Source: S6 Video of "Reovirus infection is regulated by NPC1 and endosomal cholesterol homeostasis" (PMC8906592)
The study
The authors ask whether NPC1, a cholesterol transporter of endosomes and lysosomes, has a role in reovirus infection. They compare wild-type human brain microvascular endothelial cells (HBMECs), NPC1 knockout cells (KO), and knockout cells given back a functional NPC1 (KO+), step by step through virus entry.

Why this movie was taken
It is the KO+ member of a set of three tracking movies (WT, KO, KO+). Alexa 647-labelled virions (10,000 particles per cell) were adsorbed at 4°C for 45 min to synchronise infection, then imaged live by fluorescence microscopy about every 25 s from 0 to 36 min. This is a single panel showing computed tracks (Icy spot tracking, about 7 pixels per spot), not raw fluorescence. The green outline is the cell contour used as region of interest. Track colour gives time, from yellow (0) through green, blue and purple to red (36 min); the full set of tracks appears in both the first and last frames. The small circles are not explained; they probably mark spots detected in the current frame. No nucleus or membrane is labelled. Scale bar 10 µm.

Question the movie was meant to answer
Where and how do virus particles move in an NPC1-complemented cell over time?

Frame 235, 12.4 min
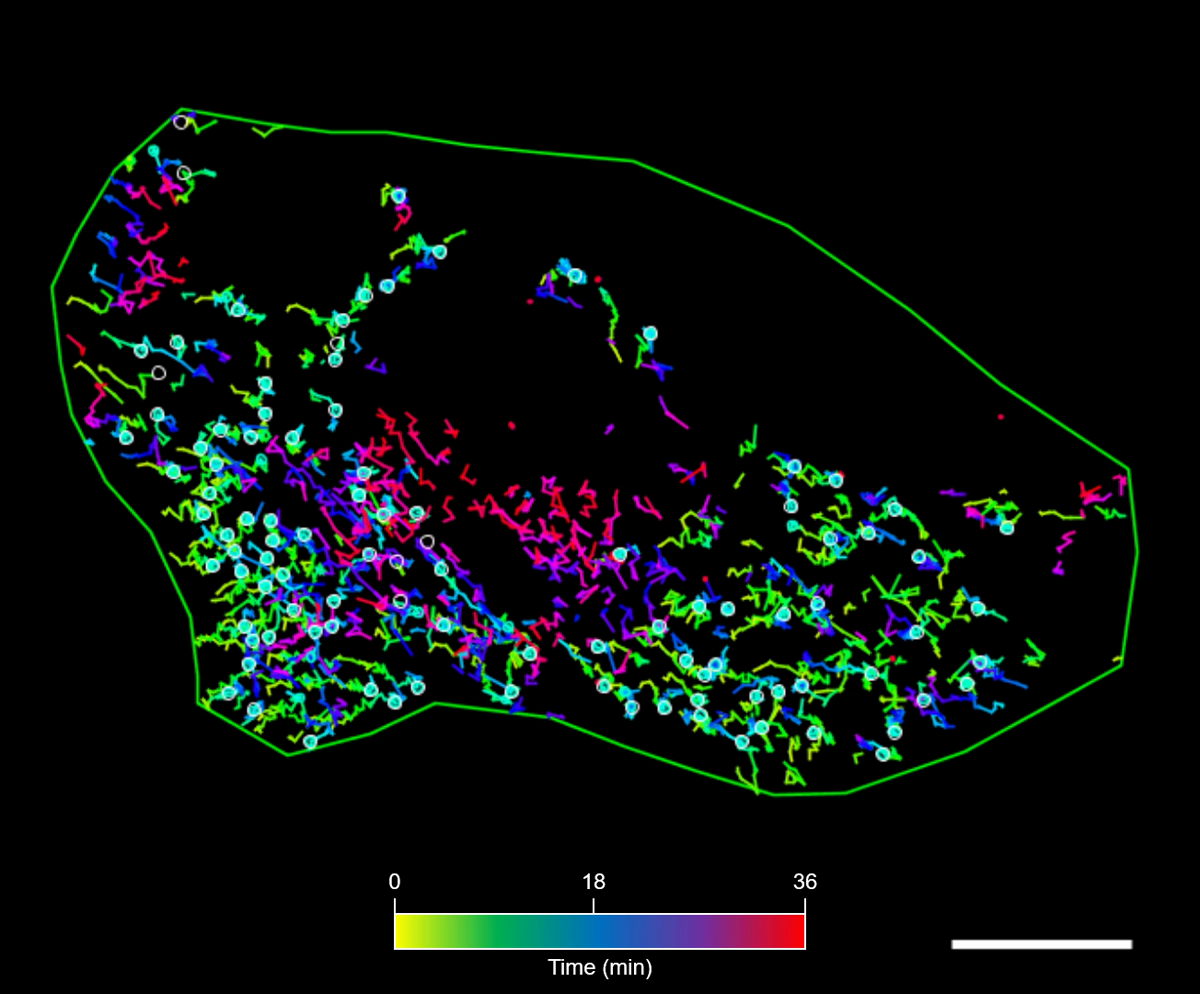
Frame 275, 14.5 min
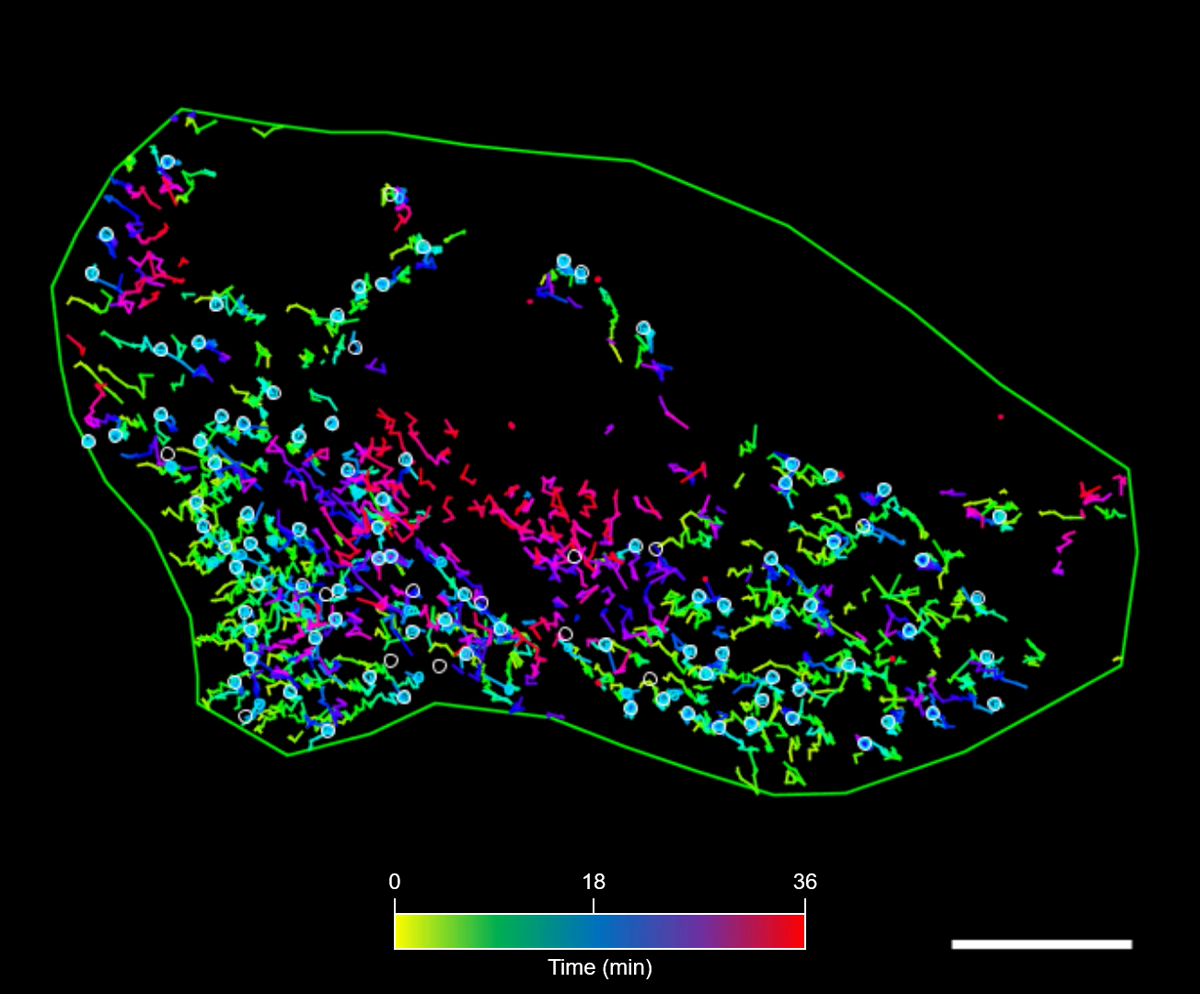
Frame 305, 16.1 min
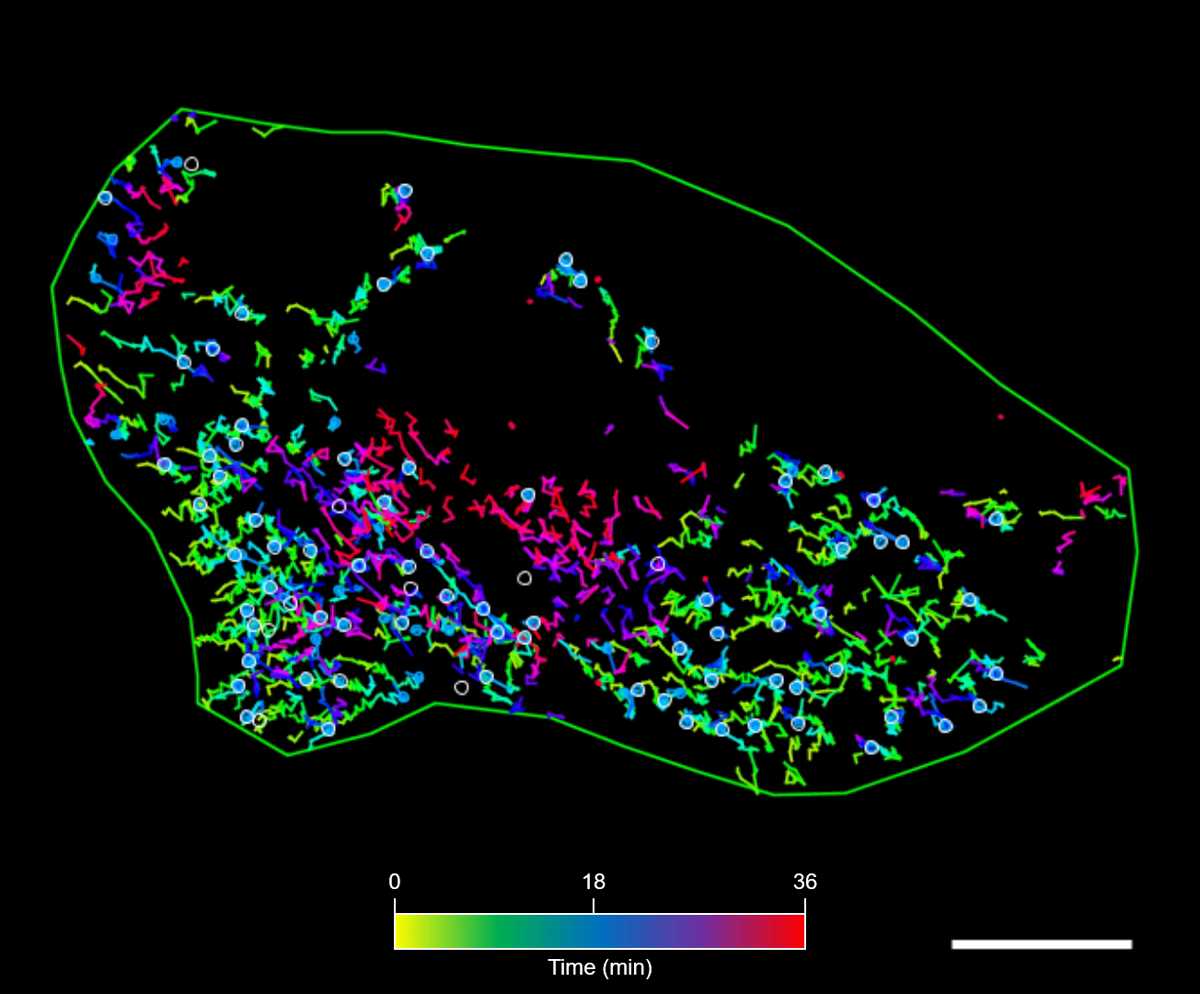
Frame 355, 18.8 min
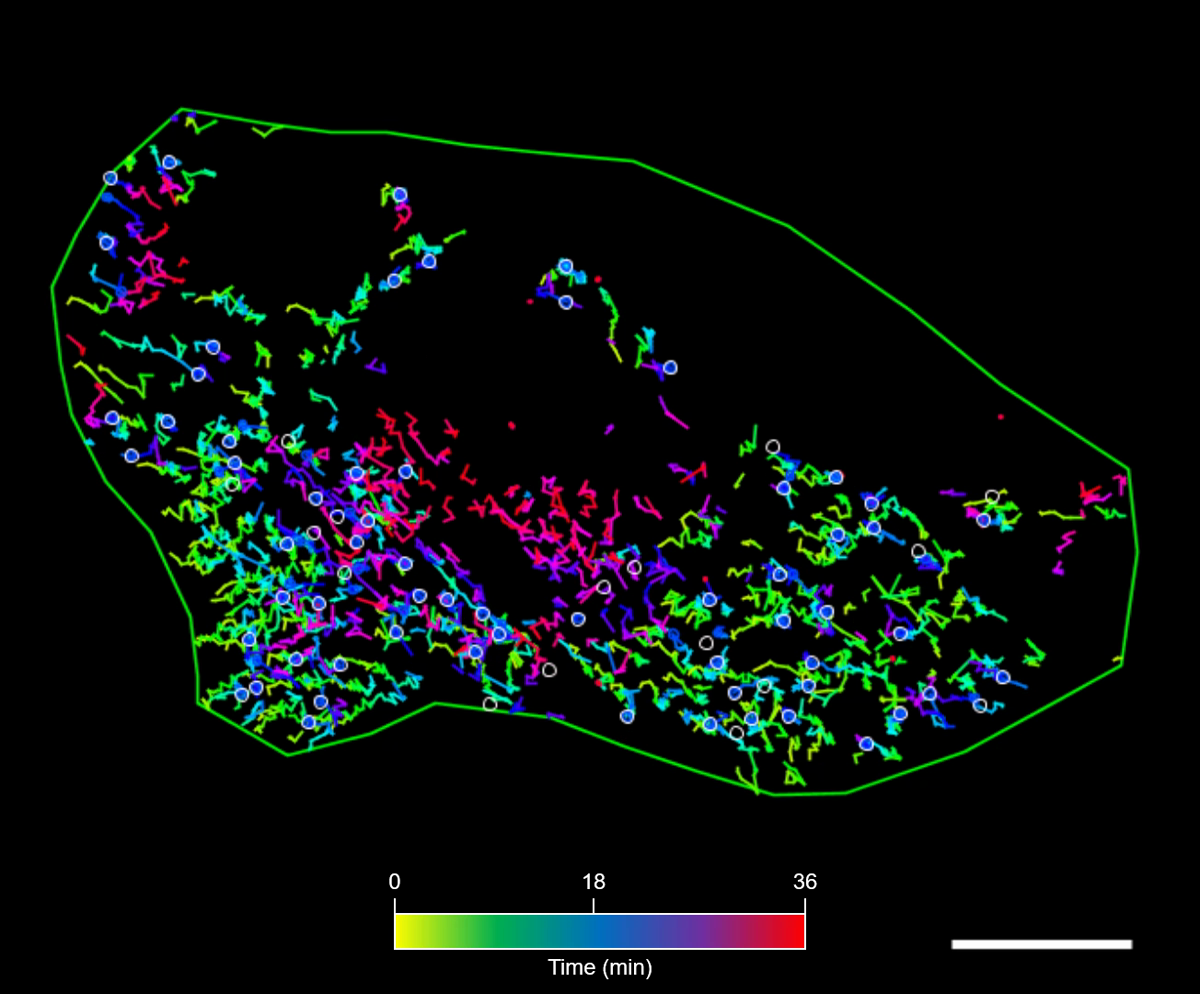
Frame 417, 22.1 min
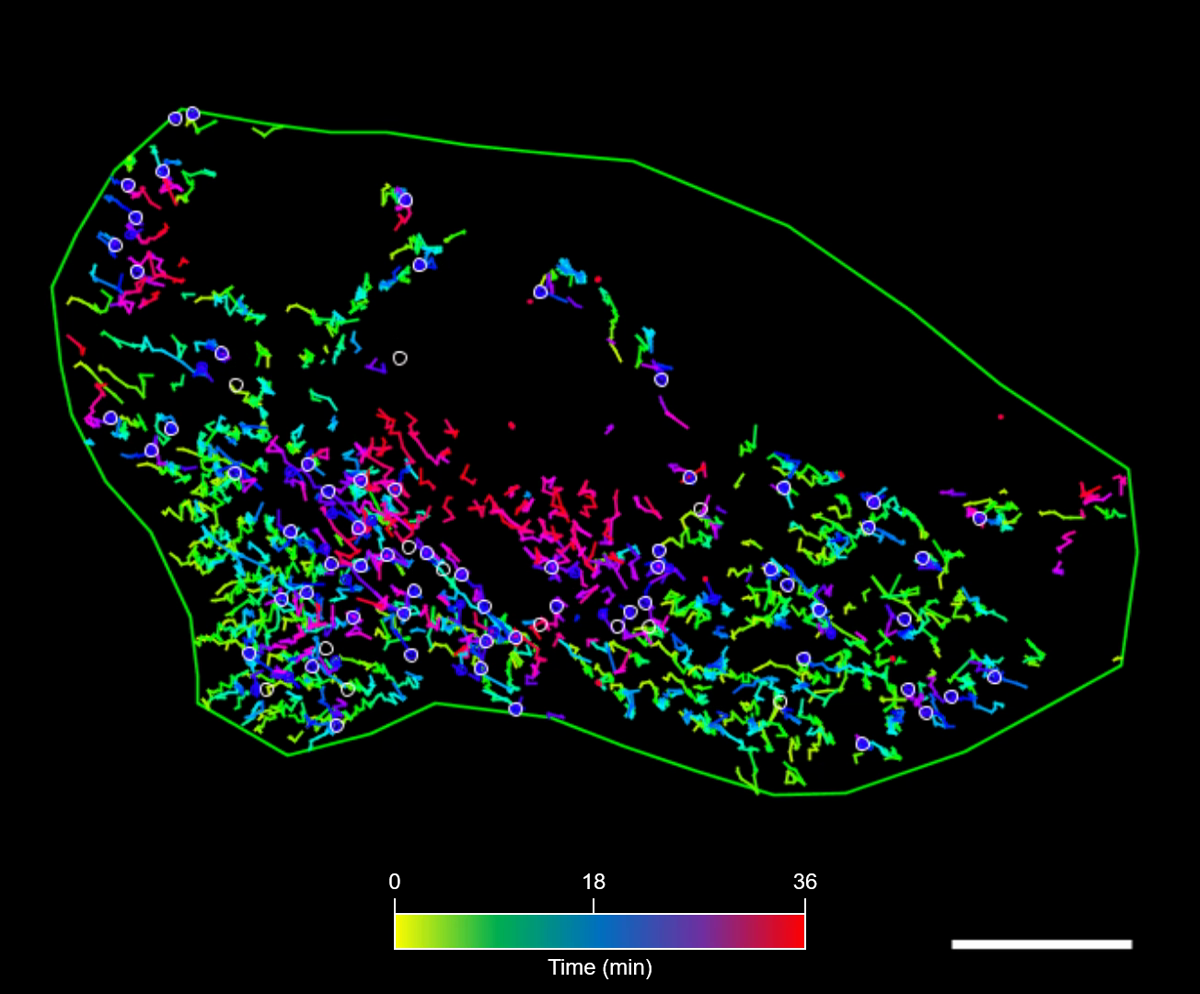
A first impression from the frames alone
The two lobes of one cell deliver virions several minutes apart. Cold adsorption should synchronise uptake, yet virions of the denser lobe draw inward mainly at 12-19 min (label time) and those of the other lobe mainly at 19-25 min. The order holds in the circled detections and in the regional fluorescence reported in the notes, where outer and inner parts of each lobe change in opposite directions. Something local seems to set the timing: access to receptor or coated pits, microtubule layout, distance to the centre, or the rounded cell lying over the later lobe. The cause is inference.

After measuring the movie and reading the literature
Virus moves inward earlier on one cell side
In one cell out of one that has two virus-rich sides, reovirus particles on the left gathered near the nucleus about five minutes before those on the right, but the right side also lies farther away and the cause is untested.

The most telling test did not clearly favour a local delay. When spots at the same distance from their gathering point are compared, the only usable pair of bins halves at 17.3 min on the left and 17.7 min on the right, though the left bin is dim. The tests of cause, an acid-sensitive dye and labelled microtubules in many isolated cells, cannot be run on these files.

What is seen is narrower. In 1 of 1 two-lobed cell, the complemented cell of S6, the left lobe delivers virions before the right. In the raw movie of that cell (S3), with true times and drift removed, the inner fraction reaches its midpoint at 12.5 min on the left and 17.7 on the right, and outer signal halves at 12.5 and 18.1 min. Five of six boundary choices keep that order; one reverses it. Circle counts from S6 agree. The track movie's time bar treats frames as even although they slow from 23.5 to 60 s, so the reader's windows are really about 9-14 and 14-19 min. The left is denser only in drawn tracks.

The image slides about 1.7 µm right in ten minutes, mimicking inward motion on the left, but the lag survives correction and a mask over the rounded neighbour. A possible refocus near 13.5 min and a late difference in spot width mean focus is not fully excluded.

The right lobe is farther from its gathering point, 14.3 against 8.3 µm, which may explain much of the lag. Favouring a local release instead, three of seven right-hand bins fall together at 17.7 min, and one coalesced punctum waits, then appears about 7 µm inward one frame later. Without it the outer half-time stands but inner arrival moves 1.1 min earlier. Linked spots show no clear left pulse.

Repetition is weak. In the knockout cell one adjacent sector pair keeps its order in nine of nine geometries, but the other three pairs do not; the wild-type cell shrinks too much to test.

The paper, the nearest work I opened, reports peripheral waiting, coalescence and rapid recruitment after about 15 min; Fig 3B misses the left-first interval. Reovirus co-transport is known in neurons. New is only the regional lag in one cell. I rate local timing at 35% and path length at 30%; the mechanism is untested.

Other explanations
1. Longer path on the right, about 30%. For: median distance to sink 14.3 µm right v 8.3 left at start; near-equal half-times in the 10.7-13.8 µm bins. Against: three right bins fall together; outer loss itself is late; the large punctum covered about 7 µm in one 23 s interval.
2. Batch delivery by few coalesced puncta, about 15%. For; inner-fraction timing moves 1.1 min without the largest. Against: outer half-time unchanged without it. Other puncta were not removed.
3. Slower surface uptake on the right, about 10%. No marker; neither supported nor excluded.
4. Drift, focus, overlying cell, deformation or clock as the whole cause, about 10%. For: rightward slide, possible refocus near 13.5 min, spot-width difference at 16.9 min, total signal rising 0.53M to 1.22M. Against: drift-corrected and masked lag; the left midpoint precedes the possible refocus.

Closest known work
PMC8906592 (source, opened in passages) is nearest: same cell, slow peripheral phase, coalescing puncta, rapid recruitment. Left as new: the within-cell order and lag in one cell, and the timing-bar error.
PMC7065821 (opened in passages): dynein-driven transport of several reovirus virions per vesicle in neurons; same co-transport idea, different cell type, no comparison of regions in what I read.
PMC6256031 (opened, one passage): an aquatic reovirus, bound at 0 min and inside by 15-30 min after cold binding; no regional timing there.
PMC7889693 (abstract opening only; not opened): cohort trafficking of EGF receptors; a lead only.
Five searches showed no title or opening reporting lobe-by-lobe virus delivery. I opened no paper on regional unevenness of endosome transport as such.

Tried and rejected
Phase correlation for drift was inconsistent; replaced by patch matching with static pattern removed. Nearest-neighbour linking gave about 0.1 µm/min net inward on both sides, a modest right rise at 16-20 min (0.3) and no clear left pulse: it does not support the left delivery time, and cannot follow fast runs at 23 s. The KO+ eight-sector test gave no half-time in 5 of 8 sectors and is not relied on; the two lobe sectors it timed gave 12.5 and 18.1 min. WT sectors rejected for cell shrinkage. Absolute inner gain is not used as virion number because total signal more than doubles. Calling all KO sectors ordered was rejected: 1 of 4 adjacent pairs is stable.

